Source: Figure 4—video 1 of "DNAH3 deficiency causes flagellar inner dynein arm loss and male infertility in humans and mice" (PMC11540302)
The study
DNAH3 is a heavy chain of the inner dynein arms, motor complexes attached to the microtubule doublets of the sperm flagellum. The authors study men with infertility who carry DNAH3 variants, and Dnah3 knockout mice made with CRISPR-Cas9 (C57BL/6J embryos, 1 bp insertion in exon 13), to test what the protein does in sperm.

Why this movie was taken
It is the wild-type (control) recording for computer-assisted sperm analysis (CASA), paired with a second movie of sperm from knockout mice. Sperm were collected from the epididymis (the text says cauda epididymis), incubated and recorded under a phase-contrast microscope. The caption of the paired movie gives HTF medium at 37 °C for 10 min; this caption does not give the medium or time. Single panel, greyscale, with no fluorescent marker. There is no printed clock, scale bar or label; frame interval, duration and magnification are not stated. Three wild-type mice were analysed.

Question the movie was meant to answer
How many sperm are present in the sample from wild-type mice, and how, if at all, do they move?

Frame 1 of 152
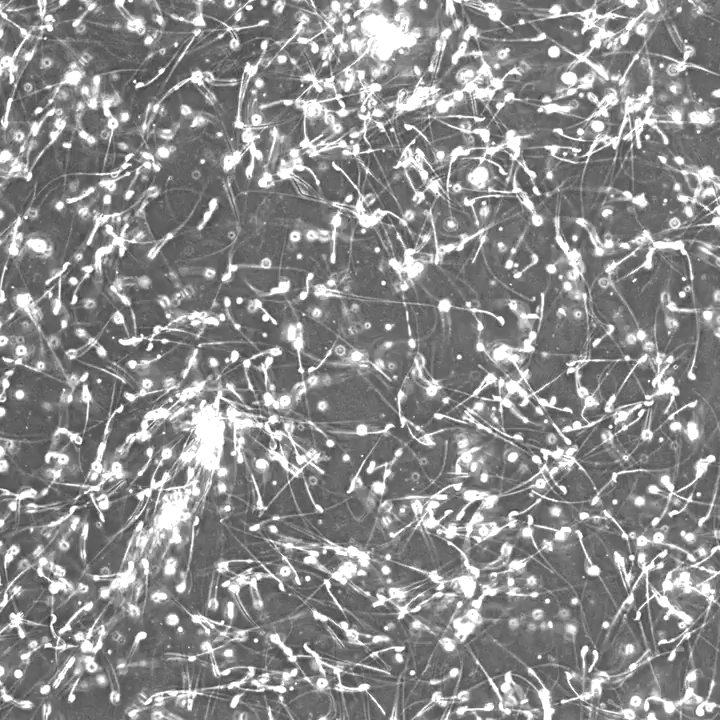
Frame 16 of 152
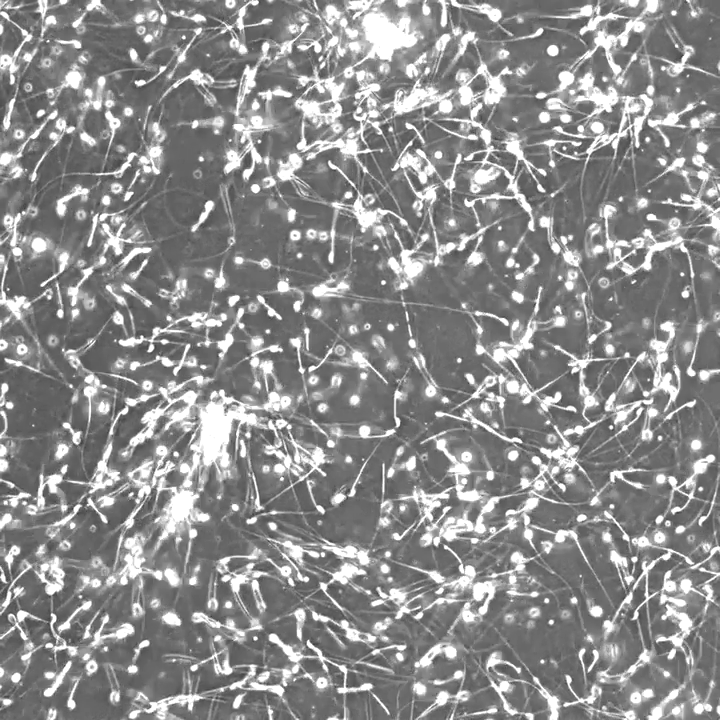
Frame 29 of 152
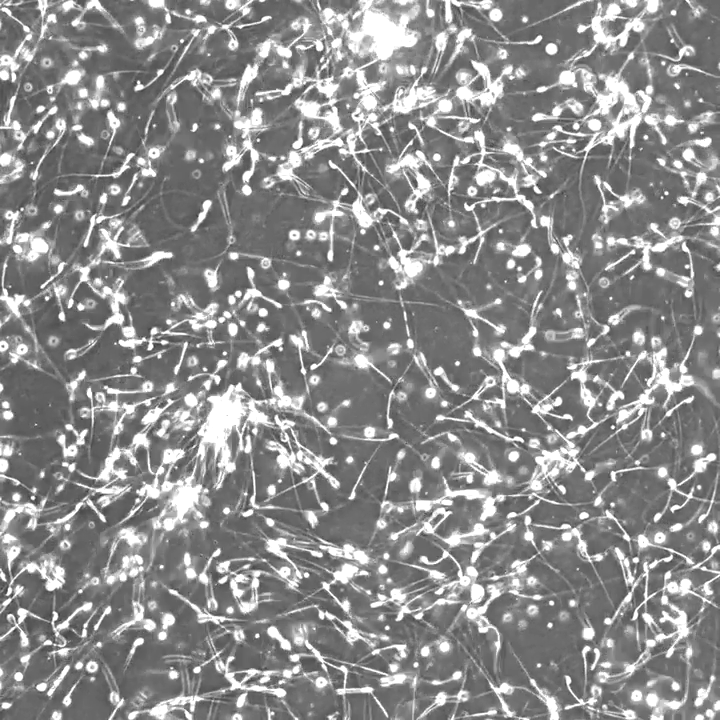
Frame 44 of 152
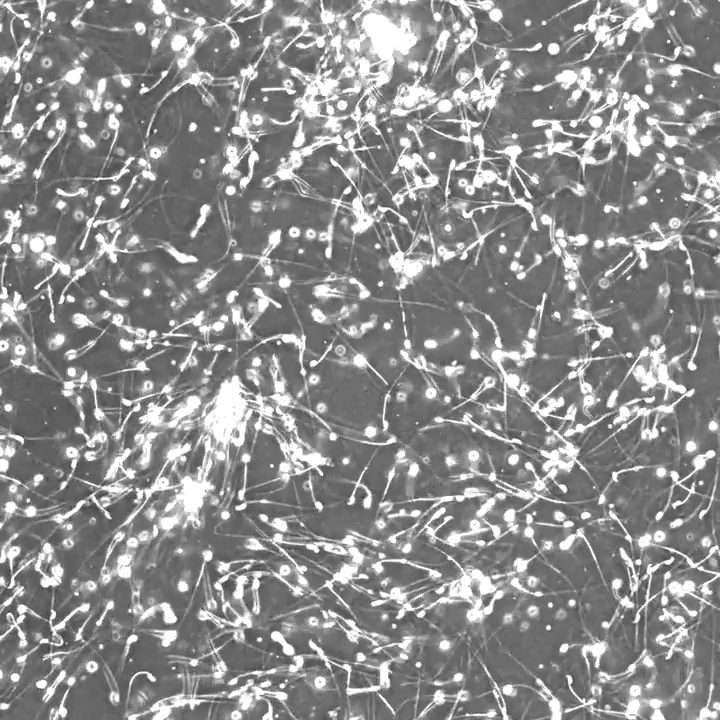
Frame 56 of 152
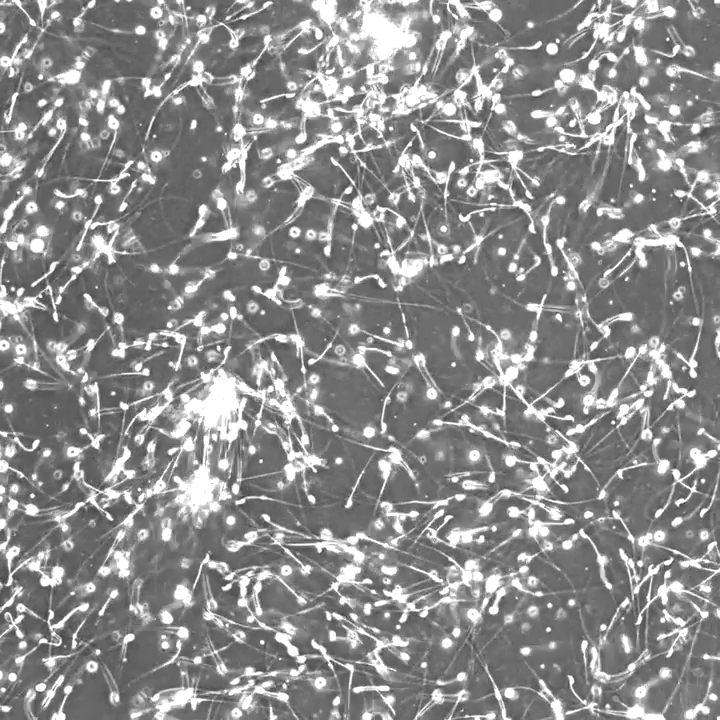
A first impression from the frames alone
The large clump's heading turns with the pair's own axis, as in a polar self-propelled body. Seen: early on (frames 1-44) the axis from the smaller mass to the large core leans to one side and the core advances toward that side. Later (about frames 81-152) the axis has swung to lean the other way and the core's path bends with it. The large core leads throughout, and many strands trail behind it. Nearby round bodies and stuck sperm do not follow. Inference: heading locked to body axis is expected if backward-pointing flagella push the core, and the turn would then be steering by uneven thrust. A uniform flow would not need to respect the axis. The notes left thrust, flow and unseen strands equal; this tilts toward thrust. A pull from ahead would also align the axis, so thrust is not proven.

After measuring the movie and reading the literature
A sperm clump turns before its axis does
In one wild-type movie, a pair of joined mouse sperm clumps travels and swings round like one stiff body, but its direction of travel changes before the line joining the clumps does, so that line is not shown to steer the motion.

The test that matters most came out against the claim. The first reader proposed that a travelling sperm clump steers along the line joining it to a smaller clump. In this wild-type movie there is one such pair and one turn, so everything here rests on a single event.

What is seen: the line swings from 24 degrees right of vertical to about 31 degrees left, the path bends the same way, and the larger clump leads throughout, in 7 of 7 tracker settings. Separation stays nearly constant. Surrounding material does not travel with the pair, and the top clump moves only about 4 pixels. Every fifth frame is a near-duplicate, which does not alter this.

Heading is not locked to the line. The large clump turns left around frame 40, when the line still leans right by 22 degrees; the line crosses vertical at frame 84-85. Part of that lead is geometry, because the front of any turning rigid pair heads inward. The midpoint is fairer. Its heading crosses vertical at frame 70-75, still before the line. It lies within 12 degrees rms of the line, better than a constant heading, but a straight line in time does better at 8.8 degrees, and the detrended correlation is -0.76. Random walks match the raw correlation in 6% of trials. In the middle of the movie the two do agree within about 8 degrees on average, which favours the first reader.

Nor is the small clump simply towed: that predicts a final lean of 14 degrees, not 31. The pair rotates about a point between the clumps.

I think unbalanced beating of agglutinated sperm moves the pair, but force was not measured and the beat was not stopped. The knockout clump is immobile, which fits, in a different and sparser sample. I had suspected that stuck sperm redirected the clump. A later test was weak: the strand bridge does not change at the turn, its correlation with turn rate is 0.22, and with speed only -0.32 after detrending. Speed stays high when the bridge measure recovers. The cause of the turn is therefore unknown.

The paper reports whole-sample motility and does not discuss moving clumps in the passages and figures examined. Self-propelled aggregates governed by asymmetry are known in deer mice, and bundles sticking to stationary objects in chickens. This is an unreplicated case of a known kind, and the axis-steering inference should be dropped.

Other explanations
1. Polar thruster steered by its own axis (first reader). For: L always leads; midpoint within about 8 deg of axis on average in the middle three fifths. Against: off-axis early and late, heading changes first, detrended correlation -0.76. Thrust with lateral slip and a torque is not excluded. About 15%.
2. M simply towed behind L. For: M passes within about 3 px of L's earlier path at y 375-400. Against: a towed trailer predicts final axis -14 deg and M at x 184; observed -31 and 211. About 10%.
3. Pull from ahead or by anchored strands. For: strands join core and surroundings. Against: no contracting strand ahead resolved; bridge test weak. About 15%, can overlap the best account.
4. Bulk flow or stage drift. Against: surroundings near zero, other clump fixed. Under 5%; much of the surroundings is stuck, and block matching underestimates the core's own motion, so weak local flow at clump depth is untested.
5. Tracking or splicing artefact. Against: 7 of 7 tracker settings agree. Under 3%.
Percentages are judgements and the accounts overlap.

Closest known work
Nearest: PMC4123693 (passages opened). Peromyscus sperm aggregates self-propel; asymmetric groups keep head/tail directionality and travel straighter, star-shaped ones cancel out and slow, those over twenty cells are often not motile. Same: net motion set by aggregate asymmetry. Differs: another genus, small groups, and no comparison of heading with a long axis in the passages read. Left as new: only that one large two-lobed house-mouse clump changed heading before axis.
PMC9338266 (passages opened): chicken sperm bundles move as units and stick to stationary objects. Differs: species, flow device, thread-like bundles.
PMC7463926 (passages opened): bovine head-to-head agglutinates with beating flagella; travel or turning not measured in the passages read.
PMC4354980 (not opened; abstract opening): attachments and rolling change single mouse sperm paths.

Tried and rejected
Axis-locked heading: rejected by detrended correlation and the linear-time comparison. Towed trailer: misses the final axis by 17 deg. Field drift: rejected. Contact or tether release as cause of the turn: tested in a check, weak, probability cut from 50% to about 25%. The inner fan block gave unreliable matches (scores 0.47-0.79, jumps up to 20 px at the search limit), so whether the fan is attached to the core is unresolved. Round-body tracking: unreliable among beating sperm, used only to show no common drift. Block matching underestimates core motion (positive control).

